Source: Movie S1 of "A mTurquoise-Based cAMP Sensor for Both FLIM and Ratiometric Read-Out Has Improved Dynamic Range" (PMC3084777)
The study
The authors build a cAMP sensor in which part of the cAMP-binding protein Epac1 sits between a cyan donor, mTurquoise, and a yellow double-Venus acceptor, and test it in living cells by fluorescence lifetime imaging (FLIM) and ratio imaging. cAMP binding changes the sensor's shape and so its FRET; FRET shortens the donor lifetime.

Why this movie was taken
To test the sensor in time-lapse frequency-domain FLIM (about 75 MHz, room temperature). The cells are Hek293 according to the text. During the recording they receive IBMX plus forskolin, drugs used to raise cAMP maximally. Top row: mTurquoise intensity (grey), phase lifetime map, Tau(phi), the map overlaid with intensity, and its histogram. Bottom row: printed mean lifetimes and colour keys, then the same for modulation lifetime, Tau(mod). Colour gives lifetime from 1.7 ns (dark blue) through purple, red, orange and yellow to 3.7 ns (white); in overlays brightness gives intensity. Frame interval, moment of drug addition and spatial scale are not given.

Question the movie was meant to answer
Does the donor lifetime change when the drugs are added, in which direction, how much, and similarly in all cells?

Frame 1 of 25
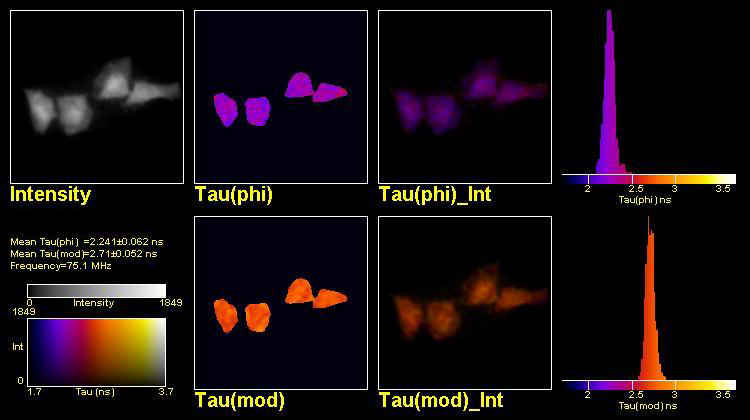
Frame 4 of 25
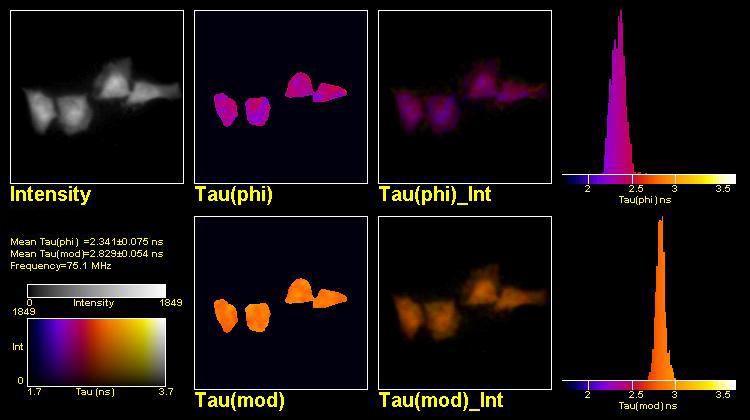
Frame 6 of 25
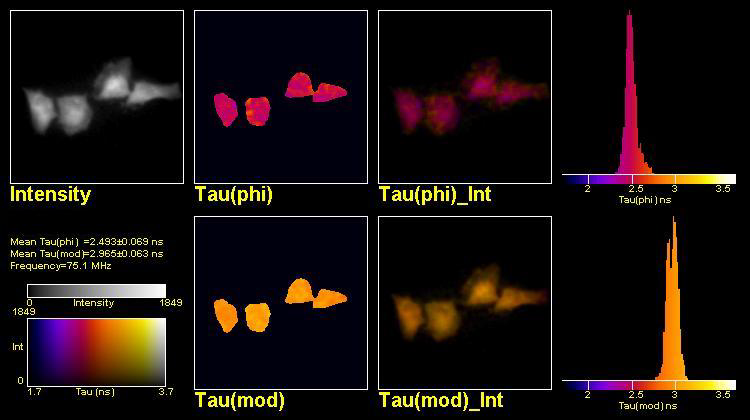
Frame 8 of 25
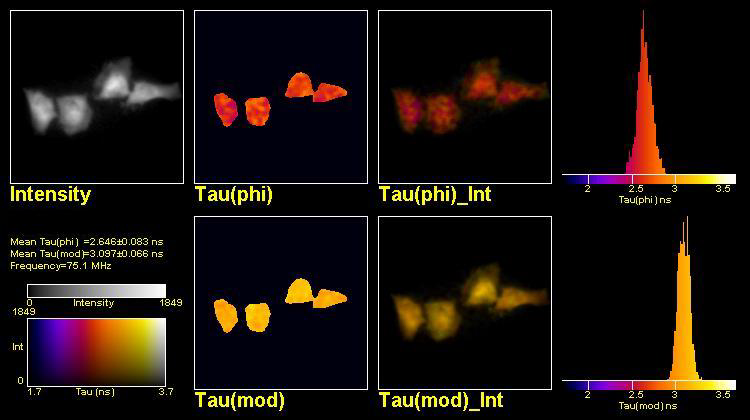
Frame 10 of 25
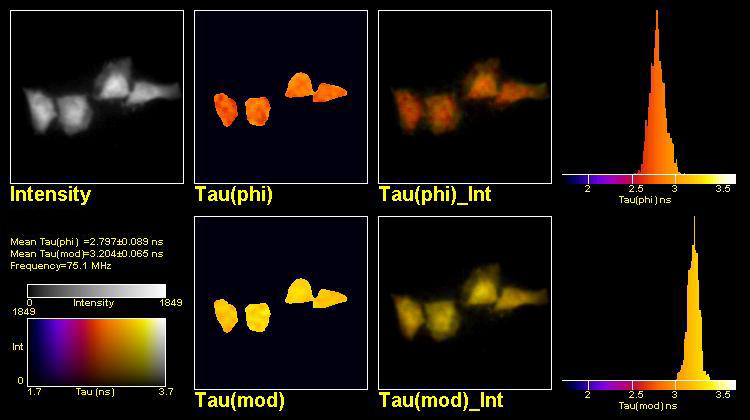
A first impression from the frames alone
The two mean lifetimes move along one straight mixing line between about 1.5 and 3.7 ns, as if donors swap between a quenched and a nearly unquenched state. The frames give a phase and a modulation lifetime at 75.1 MHz, so each pair can be converted to a phasor. My approximate values (G,S) are 0.423,0.448 in frame 1; 0.377,0.443 in frame 6; 0.353,0.441 in frame 8; 0.333,0.440 in frame 10; and 0.312,0.436 in frame 19. The intermediate points fall on the line joining the ends to within about 0.001 in S, which is what two interconverting donor populations would give. Extended to the single-exponential semicircle, the line ends near 1.5 and 3.7 ns, and the long end is close to donor without an acceptor. On this reading the long-lived fraction of molecules rises from roughly 35% to 68%. About a third of donors would be unquenched already at rest and about a third still strongly quenched at the plateau. This differs from the notes' reading, in which the plateau is set by open sensors that all keep some FRET. Immature acceptors, resting cAMP occupancy or cAMP-insensitive sensor could supply the fixed fractions. The extrapolation relies on a small change in S and on correct calibration, so the endpoints are less secure than the collinearity.

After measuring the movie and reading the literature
Sensor lifetimes follow one straight two-state line
In the four cells of this one movie, the sensor's two lifetime readings move as expected if molecules switch between two shapes as cAMP rises, but the movie cannot tell how strongly each shape is quenched or what fraction stays quenched at the end.

What cannot be tested comes first: there is one movie, no donor-only or cAMP-insensitive cells in it, no raw phase stacks and one modulation frequency. The proposed 1.5 and 3.7 ns states and their fractions are therefore untested.

When cAMP rises, an Epac sensor could open every molecule a little or move molecules from a folded to an unfolded form. The printed lifetimes bear on this because mixing two fixed populations draws a straight line in phasor space. That line is there. Over 25 of 25 frames the phasor moves 0.113 units with 0.0010 scatter and no detectable curvature; 4 of 4 cells, decoded from the maps, give nearly the same line. Models in which a state itself moves fit five to ten times worse.

The strongest rival is a single moving lifetime plus a constant unmodulated background. The absolute modulation deficit is indeed nearly constant while donor signal climbs 38%. With 11% background this rival fits only 1.5 times worse than the line. It predicts a curvature of -1.22±0.21, however, against -0.09 observed. Single cells are too noisy to decide. Switching between two ensembles remains the best reading, as an inference.

The endpoints are weaker. Two heterogeneous states anywhere on the line give the same path. Calibration errors of 1.5 degrees and 3% move the ends to 1.28-1.76 and 3.27-4.09 ns and the plateau fraction to 0.56-0.91. The donor-only reference and Table 1 values lie off the movie's line by more than its scatter. Donor intensity rises more than the literal model predicts, and later.

The source paper already treats the sensor as two states: separable fast and slow components at intermediate cAMP, some resting occupancy, and a saturated decay fitted by one exponential. That speaks against a third of molecules staying strongly quenched, although it was measured at 37 C and the movie at room temperature. The paper leaves unexplained why plateau phase and modulation lifetimes differ, 3.02 and 3.40 ns. Its decay figure shows a bent resting curve and a nearly straight saturated one, on a doubtful time axis.

The idea is in print. Levitt and colleagues reported straight phasor trajectories for a related Epac sensor under the same drugs, read them as binary switching, extrapolated to the circle and found the short end unphysical. Harkes and colleagues found that saturation changes the size, not the lifetimes, of two components. What remains is a confirmation in four cells of an older construct, and an unresolved question of plateau heterogeneity versus background.

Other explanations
1) Single lifetime (or narrow moving distribution) along the semicircle plus constant unmodulated background of about 11% of resting signal. For: modulation deficit falls from about 10.5% to 7.5% as intensity rises 38%, so absolute deficit is nearly constant (0.097-0.117); the corrected plateau is near 2.96 ns, matching the paper's TCSPC 2.97 ns (37 C). Against: rms 0.0015 vs 0.0010 for the line, which has one more parameter; worse in 4 of 4 cells but modestly (0.0018-0.0025 vs 0.0015-0.0021); predicted curvature not seen in the pooled means; resting TCSPC not single-exponential; donor-only deficit only 1.8%. As a complete explanation about 6%; as a partial contributor distorting endpoints about 40%. 
2) Calibration offset: keeps a line nearly straight but moves its ends; fits equally well. Material effect about 35% (overlaps with two-state switching). 
3) Fixed pools or continuously moving FRET without background: about 3% (poor fits). 
4) Immature/dark acceptor or cAMP-insensitive sensor: could supply fixed fractions within two-state switching; untested. The paper says Venus lacks the maturation problems of red acceptors. 
5) Display artefact or bleaching: unlikely; decoded maps match printed values and donor intensity rises.

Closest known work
Nearest: PMC7083966 (opened; Levitt 2020), mTurquoise2-Epac1-dark Venus, forskolin+IBMX. Phasor trajectories were straight, read as binary open/closed, and extrapolated to the circle at 2.93 ns and, at the short end, as short as 0.88 ns, which they judged unphysical and attributed to an extra short component. Same idea and method; differs in construct, cell (HeLa), TCSPC, and clusters that in some cases reach the circle. Left as new: only that the older TEpacVV movie shows the same straightness, with a plateau inside the circle. PMC8528867 (opened; Harkes 2021, mTurquoise2 donor): 3.4 and 0.6 ns components; saturation changed their relative magnitude, not their lifetimes. PMC3496711 (opened in passages): distance/orientation heterogeneity and dark acceptors can make tandem donors look FRET-negative. PMC4397040 (opened in passages): next-generation sensors; no phasor mixing in the passages. Raspe 2016 siFLIM is cited in PMC8528867; not opened.

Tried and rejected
Curvature: none in pooled means; per-cell errors too large to decide. Moving-state models without background: rejected, 5-10 times worse. The same models with 11% background: only 1.5 times worse, disfavoured mainly by missing curvature. Donor intensity as arbiter: rises 38% against 31% (two-component amplitude mean) or 32% (phase lifetime) predicted, and lags the nominal fraction, so it supports neither literal form and does not discriminate. Cell-brightness test for background: the four cells span too narrow a range (125-143 grey levels at rest). Donor-only and Table 1 points lie off the movie's line by 0.007 and 0.0027, more than its scatter. Per-pixel phasors not used: maps are 5x5 smoothed and recovered from compressed colours.

